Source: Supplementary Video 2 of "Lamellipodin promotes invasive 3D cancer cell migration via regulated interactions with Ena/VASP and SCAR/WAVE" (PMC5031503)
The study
The authors test what the actin regulator Lamellipodin (Lpd) does in breast cancer cell migration, invasion and metastasis, using cultured cells, mouse tumours and zebrafish embryos.

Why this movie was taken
It belongs to the intravital imaging of mammary tumours in living immunodeficient mice. Human MDA-MB-231-LM2 breast cancer cells, carrying either a non-targeting control shRNA or an shRNA against Lpd (Lpd-shRNA2), were injected into the mammary fat pad. Cyan is ZsGreen, the marker of shRNA-expressing tumour cells; red is collagen I fibres, seen by second harmonic generation. Single panel, multiphoton microscopy. The methods give 30 min of imaging in 2-min cycles, which fits the 15 frames; no clock or scale bar is visible in the frames supplied. The file has no descriptive caption: from the video order it is probably the Lpd-shRNA2 tumour, paired with a control in Video 1, but this is not certain.

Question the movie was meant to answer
Do tumour cells in this field move or extend protrusions, how many do so, and how directional is any movement?

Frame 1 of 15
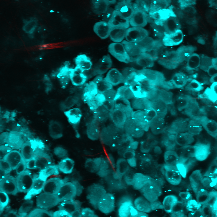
This is a living mammary tumour, in which human MDA-MB-231-LM2 cells grow in nests within the mouse fat pad. ZsGreen fills their cytoplasm and is weaker over the nuclei, so cell bodies and sizeable protrusions can be followed, and second harmonic signal shows collagen I. To move, such cells must push out their front by actin assembly, grip matrix or neighbours, and pull the rear along by actomyosin contraction. In other work, Lpd recruits Ena/VASP proteins and interacts with the Scar/WAVE complex, which drive filament elongation and Arp2/3 branching (PMC5511208). The experiment asks whether losing Lpd weakens this in tissue; this is probably the knockdown tumour, though that is unconfirmed.

At the start, most cells are rounded or polygonal and tightly packed, with no common elongation that would suggest a migrating stream. Thick collagen is scarce, limited to one broad bundle in the cell-poor stroma and a few short strong fibres, but a faint web of thin fibres also crosses the field. Such thin fibres could still be tracks, since streaming mammary tumour cells in other work use fibres under 3 µm across (PMC8234170). The clearest polarised cell sits in the ZsGreen-poor gap between nests, with a bulky body and a thin, bulb-tipped process. That could be a leading protrusion or a trailing tail; one frame cannot tell. The brightest, irregular cells probably express more reporter, but some could be dying cells or host phagocytes carrying tumour material.

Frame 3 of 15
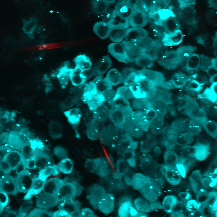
The tumour cells hold their places and shapes over these two cycles, about 4 min by the stated protocol. Neighbours in the packed nests keep the same contacts, and the slight shift shared by cells and collagen fibres is tissue drift, not migration. The tailed cell between the nests keeps its broad body, corner and bulb-tipped process, with no clear extension or retraction. That process is therefore not a fast-growing protrusion just now; it may be held by an adhesion at its tip, or actin assembly may be balanced by retraction, but its polarity remains unresolved.

In other mammary tumours, the fastest crawling cells cover several micrometres in this time, so such movement would probably show here. Slower migration could still emerge, and thin lamellipodia containing little ZsGreen could escape detection. Crowding or firm cell contacts could explain this quiet as well as Lpd loss. The very bright cells also keep their outlines, giving no sign of active fragmentation or of host phagocytes crawling.

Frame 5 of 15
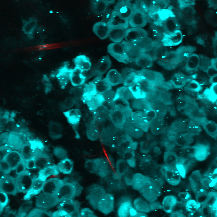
The tumour cells still neither crawl nor extend a lasting protrusion, about 8 min into the recording by the stated protocol. Nest neighbours keep the same contacts, and the tailed cell keeps its corner and bulb-tipped process; the small displacement it shares with the surrounding cells is again tissue drift. A process held this steadily is more likely anchored, or a resting extension, than a growing front, though its polarity stays unresolved.

The dimmer cells lining the gap between nests are informative because one side is not pressed against labelled neighbours. They keep smooth, rounded free edges, so crowding alone is a weaker explanation for their stillness. Their cortex is probably under tension without enough local actin assembly to push a front out, as Lpd loss could produce, but firm adhesion to neighbours or weak grip on the thin collagen here would look the same. Blebs typically expand within 30 s and retract within about 2 min in other cells, MDA-MB-231 among them (PMC9016622), so brief ones could fall between cycles.

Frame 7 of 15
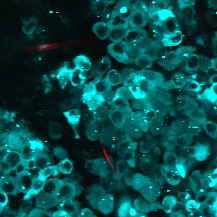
The tumour cells remain in place, now about 12 min into the recording by the stated protocol: nest neighbours keep their contacts, free edges stay rounded, and the tailed cell neither lengthens its bulb-tipped process nor draws its body toward it. A sustained crawl would need the front to advance or the rear to retract, and neither is visible, so this process is still best read as a resting or anchored extension.

The collagen fibres add a little to this. The one running beside the central nest keeps its course, without new bending or displacement toward a cell, so there is no sign that nearby cells are hauling on it. Steady tension on a stiff fibre would look the same, however. The stillness fits weak protrusion after Lpd loss, but this field alone cannot separate that from low motility in this part of the tumour.

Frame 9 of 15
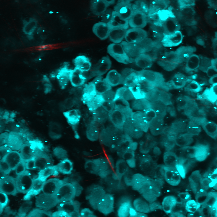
The tumour cells stay put through another two cycles, reaching about 16 min by the stated protocol. Nest contacts persist, and the tailed cell keeps both its corner and its bulb-tipped process without its body moving toward either.

The brightest cluster beside the gap is a harder case, because unlike the smooth, dimmer cells nearby it has ragged, granular margins. Those margins could be mistaken for protrusions, but they keep the same outline across this interval. Ruffles and lamellipodia built by actin assembly usually advance, fold back or retract within minutes in other cells, so this roughness is probably not active protrusion. Uneven, vesicle-rich cytoplasm, a stressed or dying cell, or adherent debris would explain it better, though ZsGreen alone cannot say which. So even the irregular cells add no clear motile cell to the count, and with no displacement there is no directionality to measure.

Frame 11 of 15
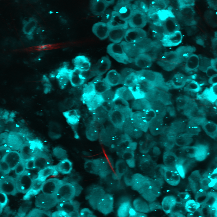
The tumour cells remain stationary through about 20 min by the stated protocol. Nest neighbours keep their contacts and the tailed cell keeps its corner and bulb-tipped process; the slight shift it shares with cells and collagen around it is drift.

The nuclei, seen as ZsGreen-poor ovals, add a second test, because a cell squeezing through tissue must also move its nucleus, its largest and stiffest organelle. The elongated cell at the edge of the upper nest has its nucleus at one end and most of its cytoplasm at the other, a layout that could suit a migrating cell. Yet its nucleus does not shift within the cell, and neither end advances or retracts. So this asymmetry is probably a resting shape set by packing or adhesion. Polarised shape alone is therefore poor evidence of motility here, and the lasting quiet fits weak protrusion after Lpd loss without proving it.

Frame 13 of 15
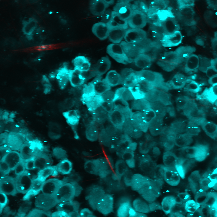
The tumour cells remain in place through about 24 min by the stated protocol. Nest contacts and free edges persist, and the tailed cell keeps its process while its ZsGreen-poor region, probably the nucleus, stays at the broad end away from the tail. A nucleus behind the bulk of the cytoplasm is common in mesenchymal migration, but without advance at the tip this does not establish a front. The small bright specks inside many cells vary slightly in shape but mostly stay at the same site in their cell, riding with the tissue drift. They are therefore lasting bodies, perhaps reporter aggregates or lysosomes, and give no sign of long-range vesicle traffic at this sampling.

This stillness now spans most of the recording, making brief pauses in otherwise fast-crawling cells an unlikely explanation. It fits weak protrusion after Lpd loss, but anaesthesia, cooling or poor perfusion could also slow cells. Host cells are unlabelled here, so no moving neighbour serves as an internal check that this tissue can support motility.

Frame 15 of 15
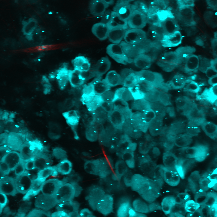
The tumour cells end the recording almost as they began it, about 28 min in by the stated protocol: nest neighbours keep their contacts, and the tailed cell keeps its corner, process and nuclear position. The shift shared with the collagen is drift; apart from it, the nest and gap cells that can be followed stay within about a twentieth of a cell diameter. The nearest thing to a protrusion is a blunt process on an isolated dim cell in the stroma, near the broad collagen bundle. It has grown brighter and its tip lies slightly further out, but nearby fragments brighten too, so it is probably coming into focus rather than extending.

No cell in this field clearly migrates or sustains a new protrusion, leaving no directionality to measure. If these cells are roughly 15–20 µm across, even the 0.2 µm/min of slowly migrating MDA-MB-231 cells in other xenografts (PMC8674234) would have moved one by about a third of its diameter, so only slower creep, brief protrusions or movement out of the plane could have been missed.

Too little Lpd to support Ena/VASP- and Scar/WAVE-driven actin assembly would explain cells that hold shape and contacts without advancing. But most tumour cells in such xenografts are non-motile (PMC8674234), so a quiet field can occur with Lpd present. Attributing the quiet to knockdown needs matched control fields and confirmation of this tumour's identity.

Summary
To migrate, these tumour cells must extend a front by actin assembly, grip collagen or neighbours, and contract the rear. In other work, Lpd supports the first step by recruiting Ena/VASP and working with the Scar/WAVE complex (PMC5511208). Here, over about 28 min by the stated protocol, cells in the mammary tumour kept a stationary, packed arrangement. From frame 1 to frame 5 (0–8 min) nest neighbours kept their contacts and the smooth free edges of the dimmer gap cells stayed rounded. By frames 9 and 11 (16–20 min) ragged bright margins, nuclei and polarised shapes were also unchanged. At frame 15 (28 min) the tailed cell in the gap still had its corner and bulb-tipped process. Cells and collagen shared a small drift, roughly a ninth of a cell diameter. The nests and one dim gap cell faded while the stroma around the broad collagen bundle brightened, probably a slow focal shift or tilt with some bleaching. Weak protrusion, firm adhesion, little thick collagen or poor tissue condition could each explain this quiet.

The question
For this field the movie answers partly. No cell clearly migrated or sustained a new protrusion: the count is none detected, and with no displacement, directionality cannot be measured. Frames 1, 5, 9, 11 and 15 show this best in the nest neighbours, the gap-lining cells and the tailed cell, whose existing process did not advance. With the shared drift removed, the nest and gap cells followed stayed within about a twentieth of a diameter. One isolated stromal cell's blunt process brightened and its tip shifted slightly, an uncertain candidate that focal change could explain. Thin lamellipodia, blebs shorter than a cycle, finer creep and movement out of plane could be missed. The paper's Video 1, probably the paired control, also has static packed nests. In its cell-poor, collagen-rich stroma, though, two small labelled bodies changed shape and shifted by about 0.4 cell diameters; they could be small cells, fragments or phagocyte contents. Its collagen is far denser, so that difference cannot be credited to Lpd. The movie cannot say whether Lpd loss caused the stillness, because the tumour's identity is unconfirmed and most cells in such xenografts are non-motile anyway (PMC8674234). Several animals and fields matched for collagen are needed.

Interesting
First, the tailed cell keeps a bulb-tipped process for the whole recording. The persistence is clear; anchorage is a guess. It could be an adhesion-held extension, a tail or a stalled front. Longer three-dimensional imaging with F-actin and adhesion reporters, plus laser severing to test for recoil, would separate these.

Second, a cell in the upper nest carries a large, very bright round body in every frame shown. It could be an engulfed neighbour or apoptotic fragment, a reporter aggregate, or a cell overlapping in depth. I am unsure which; z-stacks with membrane, lysosome and cleaved-caspase labels would test it.

Third, ZsGreen varies strongly between neighbours, and the brightest cells are often irregular. The variation is clear, though its cause is not: vector copy number, dying cells or host phagocytes could contribute. If it reflects vector expression, knockdown may be mosaic. Lpd staining against ZsGreen, with human-cell, macrophage and death markers, would show.

